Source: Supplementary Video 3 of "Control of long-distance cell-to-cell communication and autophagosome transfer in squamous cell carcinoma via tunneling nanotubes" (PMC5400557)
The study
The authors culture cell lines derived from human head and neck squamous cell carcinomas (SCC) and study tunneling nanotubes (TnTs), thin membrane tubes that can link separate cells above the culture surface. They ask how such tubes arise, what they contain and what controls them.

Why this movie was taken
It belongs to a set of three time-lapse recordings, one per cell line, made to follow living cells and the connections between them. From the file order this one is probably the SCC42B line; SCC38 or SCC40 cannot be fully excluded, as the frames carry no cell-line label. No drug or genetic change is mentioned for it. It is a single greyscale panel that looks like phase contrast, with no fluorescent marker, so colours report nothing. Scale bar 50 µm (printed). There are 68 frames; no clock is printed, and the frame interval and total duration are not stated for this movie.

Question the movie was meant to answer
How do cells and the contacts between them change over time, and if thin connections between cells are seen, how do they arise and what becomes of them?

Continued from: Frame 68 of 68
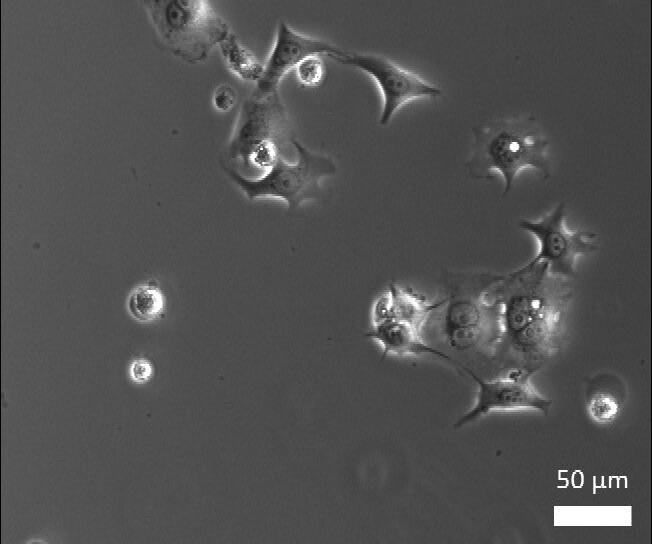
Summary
These carcinoma cells balance actin-driven spreading against actomyosin contraction, presumably, since neither was labelled. When a margin collapses while its tip holds, or two linked cells move apart, cytoplasm narrows into a thin process; renewed spreading or retraction removes it. Early on (frames 1–11) the island closed internal gaps and the pair's cells pressed together. Contraction then became prominent (frames 15–38): the pair's left cell attached to the bridged cell by frame 17, and a strand present from the start was stretched from about 30 to 70 µm as the two island cells it joined moved from about 65 to 100 µm apart (nucleus to nucleus, by frame 38). Later, spreading and tension alternated. The thread faded across the flat cell's lamella and could not be followed after about frame 46, while the lower-left cell's broad arm narrowed into a new strand. The pair's right cell withdrew a tail (frames 1–4), then made and dismantled four slender processes (about frames 10–18, 23–43, 46–52 and 56–61). The left cell's contact changed from thread to tail to sheet, while the older bridge lasted throughout. A solitary cell rounded at frame 15, blebbed from frame 19 and ballooned by frame 28, probably dying. No division was seen.

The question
Partly. Contacts are dynamic: most thin links or processes arose when existing cytoplasm narrowed as a body or margin withdrew (island thread, to frame 38; lower-left strand, frames 38–48; right cell's processes, frames 10, 23, 46 and 56). This resembles the cell-dislodgement route described elsewhere (PMC13237313), and in the SCC38 recording of the same set long straight threads likewise join cells that have moved apart. One contact was made by extension (frames 15–18). Thin processes ended by retraction without a thread (frames 1–4), kinking and curling (frames 40–43) or spreading back into the cell (frames 19–21, 53 and 62). The island thread is the best nanotube candidate; it broke or was masked by about frame 48. The older bridge predates the movie, so its origin is unknown; offset parallel arms (frames 12–18) and an outlined end (frame 43) suggest overlapping processes. Suspension above the substrate, contents and open-endedness cannot be judged, so no strand is proven to be a TnT.

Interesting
The flat island cell keeps two paired nuclei with no visible border from start to end, and its vacuolated neighbour also appears to contain more than one. Failed cytokinesis or fusion could explain this. Binucleation is likely for the first cell and tentative for the second. Membrane and DNA labels, with longer lineage tracking, would test it.

The pair's right cell forms its slender process four times from roughly the same side, where it also began with a tail. It may keep a lasting adhesion or polarity cue there, though a neighbour's position could also bias it. I am moderately confident of the repetition, not the cause. Imaging paxillin and F-actin, with myosin inhibition, would test it.

The dying cell's clear balloon is largest at about frames 30–34, shrinks from about frame 36, is small by frame 48 and nearly gone by frame 68. The membrane may have leaked or ruptured, or the balloon may have turned behind the core. The shrinkage is clear, its cause uncertain. Annexin V, a membrane-impermeant DNA dye and a caspase reporter could order the events.

